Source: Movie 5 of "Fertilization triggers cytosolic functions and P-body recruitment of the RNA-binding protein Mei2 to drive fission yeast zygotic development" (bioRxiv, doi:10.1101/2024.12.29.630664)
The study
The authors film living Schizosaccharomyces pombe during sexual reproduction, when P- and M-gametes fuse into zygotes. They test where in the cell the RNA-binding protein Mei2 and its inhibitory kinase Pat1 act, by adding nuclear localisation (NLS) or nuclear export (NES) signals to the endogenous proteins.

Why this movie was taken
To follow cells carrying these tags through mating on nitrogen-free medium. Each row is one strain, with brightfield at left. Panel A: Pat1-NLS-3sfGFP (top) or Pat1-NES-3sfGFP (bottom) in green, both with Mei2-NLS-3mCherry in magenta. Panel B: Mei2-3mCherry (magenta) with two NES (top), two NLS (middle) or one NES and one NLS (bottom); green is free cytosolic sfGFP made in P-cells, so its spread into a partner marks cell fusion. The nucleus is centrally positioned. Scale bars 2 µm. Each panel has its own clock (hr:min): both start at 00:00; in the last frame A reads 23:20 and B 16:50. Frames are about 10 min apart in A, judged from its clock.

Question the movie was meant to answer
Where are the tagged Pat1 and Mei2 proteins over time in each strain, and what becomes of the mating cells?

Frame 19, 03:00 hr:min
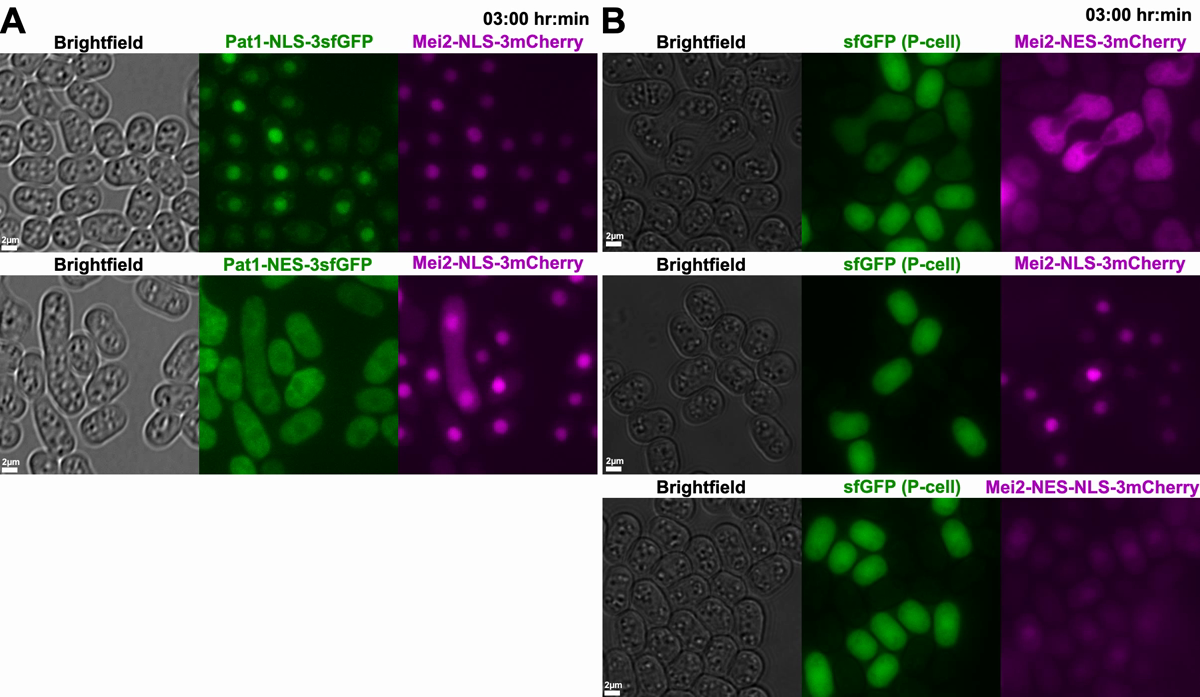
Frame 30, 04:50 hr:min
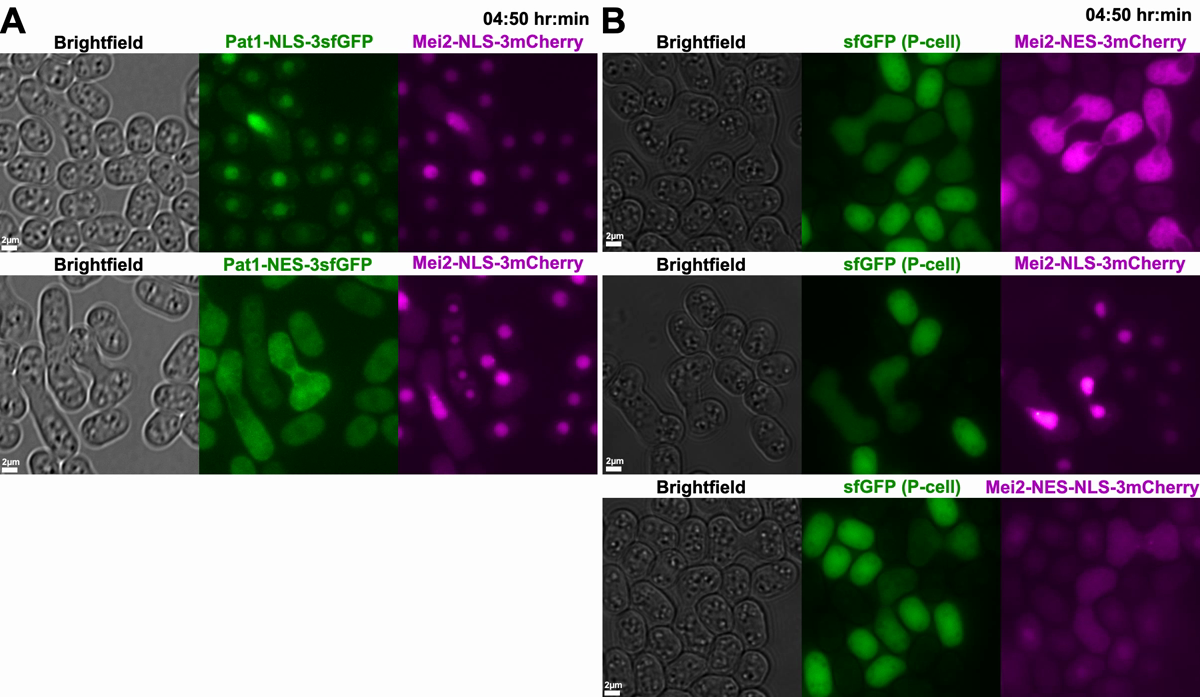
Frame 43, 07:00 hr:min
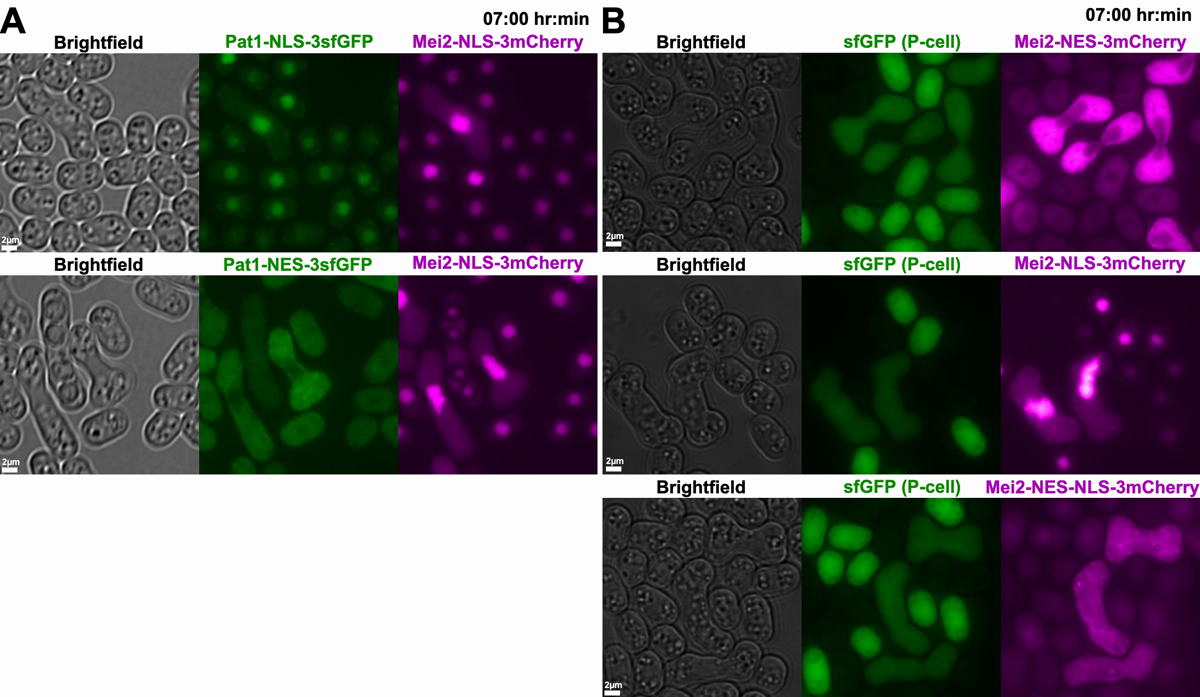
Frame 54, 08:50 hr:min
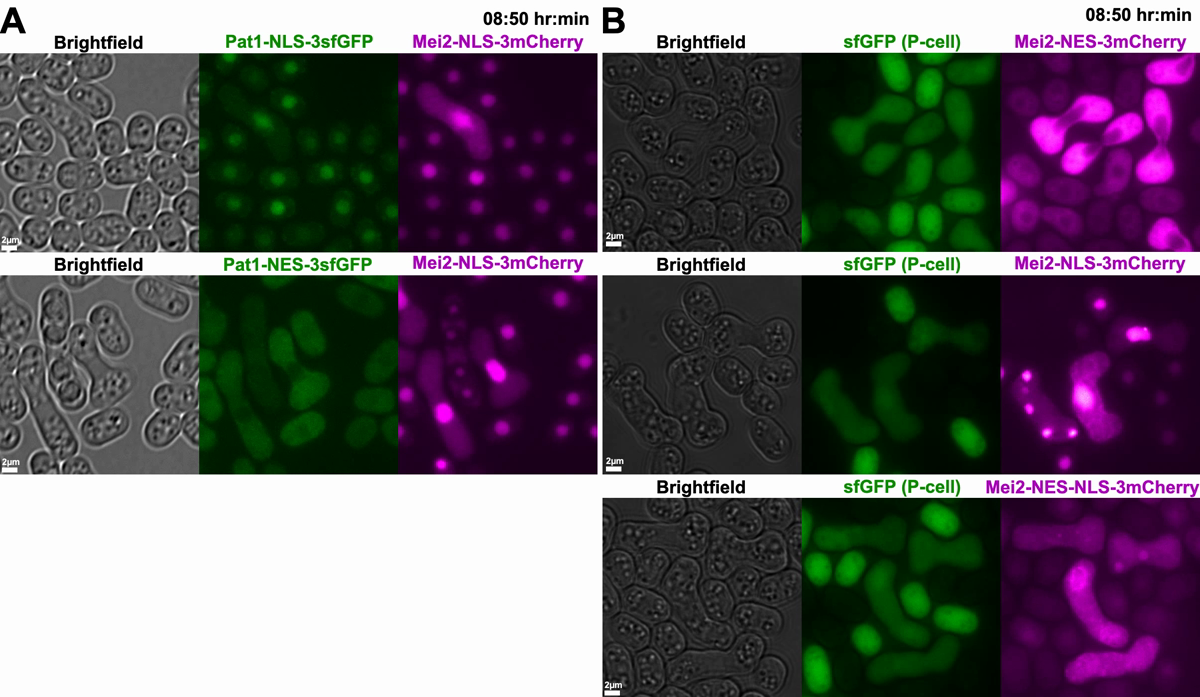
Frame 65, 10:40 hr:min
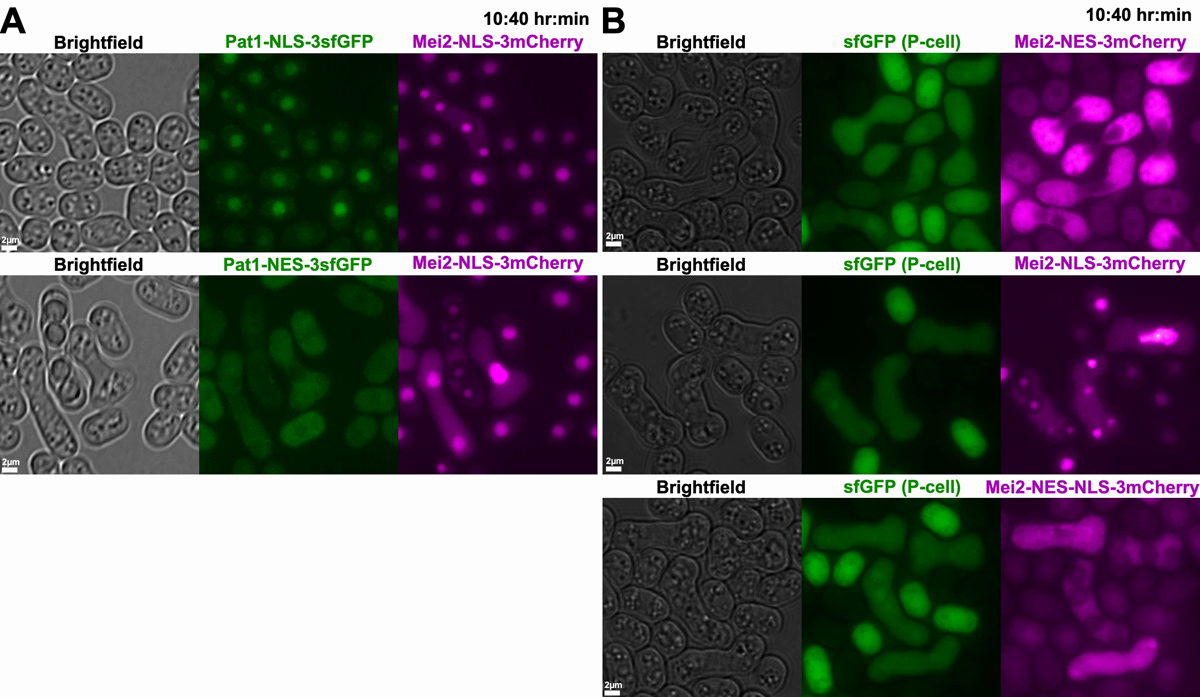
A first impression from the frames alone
P-cell reporter seems to recover after fusion in Mei2-NES zygotes but stays low in Mei2-NLS zygotes. Seen: sfGFP drops in Mei2-NES pairs when P-cells share it with partners. Over the following hours both halves of these zygotes look brighter again and approach the unfused P-cells beside them. Mei2-NLS zygotes stay much dimmer than their unfused P-cell neighbours to the end. The comparison is made within each field, so display scaling alone does not easily explain it. Inference: the P-cell expression programme may stay on, or restart, when Mei2 is kept out of the nucleus, while nuclear Mei2 or meiotic entry shuts it off. That would be a loss of zygotic identity beyond failed division. The change was judged by eye, not measured.

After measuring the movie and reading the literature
Undivided yeast zygotes keep making a constitutive marker
In the few fused yeast cells measured with the meiosis switch Mei2 kept out of the nucleus, a fluorescent marker built up for about eight hours and then levelled off, while sporulating cells first gained and then lost it; because the marker has an always-on promoter, this says nothing about mating identity.

In the movie, P-cells carry free green protein that spreads into the partner at fusion. The first reader thought the green recovers in zygotes whose Mei2 is kept out of the nucleus (Mei2-NES), stays low when Mei2 is nuclear (Mei2-NLS), and that the P-cell programme might stay on.

The decisive control for mechanism is missing: no movie opened shows a constitutive marker in another zygote that arrests after S-phase, and synthesis and degradation were not measured.

The brightening is real but partial. Whole-zygote totals rose in 5 of 5 Mei2-NES zygotes; the three followed from early on went from 80, 49 and 74 at frame 25 to 127, 102 and 123 at frame 83. Two of those three clearly level off near frames 55-60. They end near 0.6 of gamete concentration. Unfused P-cells also gained 21-34% over the movie, so bleaching is not the cause and part of the rise is shared.

The contrast was half right. All 3 Mei2-NLS zygotes also gained green first (64 to 94, 66 to about 91, 62 to 95), peaked around division, then fell to 68, 70 and 82. They are larger, which dilutes the signal. All 4 Mei2-NES-NLS zygotes, which sporulate, also fell from their peak. Aligned to fusion, the first gains overlap (NES +26 to +35, NLS +25 to +30), so the gap opens mainly late.

The identity reading fails on the construct: this sfGFP has the constitutive tdh1 promoter. It marks parentage, not fate.

Movie 7 carries another GFP from that promoter. One Mei2-NES zygote rose from 155 to 369 between frames 20 and 60; one Mei2-NLS zygote went from 161 to 178, then 97.

The best explanation is that Mei2-NES zygotes, which the paper shows replicate but do not divide (Fig. 3I), accumulate a stable protein, while sporulating zygotes lose their gain. Seen: the rises and falls. Untested: why. Higher output after S-phase is known in growing fission yeast (PMC10152140), so this is a new case of a known kind. I found no report of it in the passages read or in Figs 3, S3 and S8; other figures were not opened.

Against my reading: in Movie 7 the strains differ before division, in one zygote each; mei2-delete zygotes are dim but distorted; Fig. 3K does not visibly show brighter NES zygotes; and mCherry bleed-through is incompletely excluded. Comparing mei4-delete or sme2-delete zygotes would decide whether arrest alone suffices.

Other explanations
1. P-cell identity retained or restarted: the reporter is ptdh1, not P-specific pmap3, and the effect recurs with ptdh1-PP7-GFP. These data cannot test identity. Support <0.03.
2. Cytosolic Mei2 without its nuclear action raises protein output or stability: for, the pre-division gap in Movie 7 (1 zygote per strain) and dim mei2-delete zygotes. Against, overlapping early gains in the main movie (+26 to +35 NES, +25 to +30 NLS), and mei2-delete zygotes look distorted or lysed. About 0.15.
3. Dilution by expansion alone: contributes, but cannot make totals rise or fall. <0.05.
4. mCherry bleed-through into green: against, pre-division Mei2 levels are the same in NES and NLS (paper Fig. S3G) yet Movie 7 green differs; magenta turns granular while green stays smooth. For or unresolved: green and magenta correlate inside zygotes (r 0.47-0.85), as thickness would also give; in Movie 6 the cytosol of bright-magenta NES zygotes reads 21-33 green against 2 at a gamete point probably outside a cell. A contribution to the late difference remains possible; about 0.08 as main cause.
5. Bleaching, haze, display scaling: within-field references argue against these as main cause, though Movie 7 NES background also rises 42>89.

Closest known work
Nearest opened: PMC10152140 (keyword passages). In growing fission yeast of equal size, global translation is 35-40% and transcription 30-35% higher in G2 than G1. Same: more output after S-phase. Differs: mitotic, not starved zygotes, no Mei2. PMC7815208 (opened by keyword): Mei3/Mei2 zygote cell cycle and mating blocks with ptdh1, pmap3 and pmam1 fluorophores; sme2-delete arrests at 4C, many mei2-delete zygotes replicate. No post-fusion reporter level in the passages read. Not opened, abstracts only: PMC6449359 (translation elongation drop at anaphase II in yeast meiosis) and PMC5482981 (pat1ts mei4-delete G2 arrest without growth). Left as new: only the description of a constitutive reporter's rise and plateau in Mei2-NES zygotes against rise and fall in sporulating ones, in the few zygotes counted.

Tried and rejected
P-specific promoter reading: rejected by the legend. Redistribution between halves alone: rejected by whole-zygote totals. Bleaching and haze as main cause: rejected by unfused P- and M-cells. Pixel correlation for bleed-through: positive in both strains, confounded by thickness. Movie 6 bleed-through test: inconclusive. Fixed discs in Movie 7 wt, mei2-delete and NES-NLS rows included misplaced points, so their ratios (0.49, 0.27, 0.53) are only indicative. Movie 7 segmentation covers one zygote per strain with clipping in NES. A steady rise to the end in NES: rejected, totals plateau. My first draft gave 15-25% for the unfused-cell rise and unaligned early gains; both are corrected here from a check.

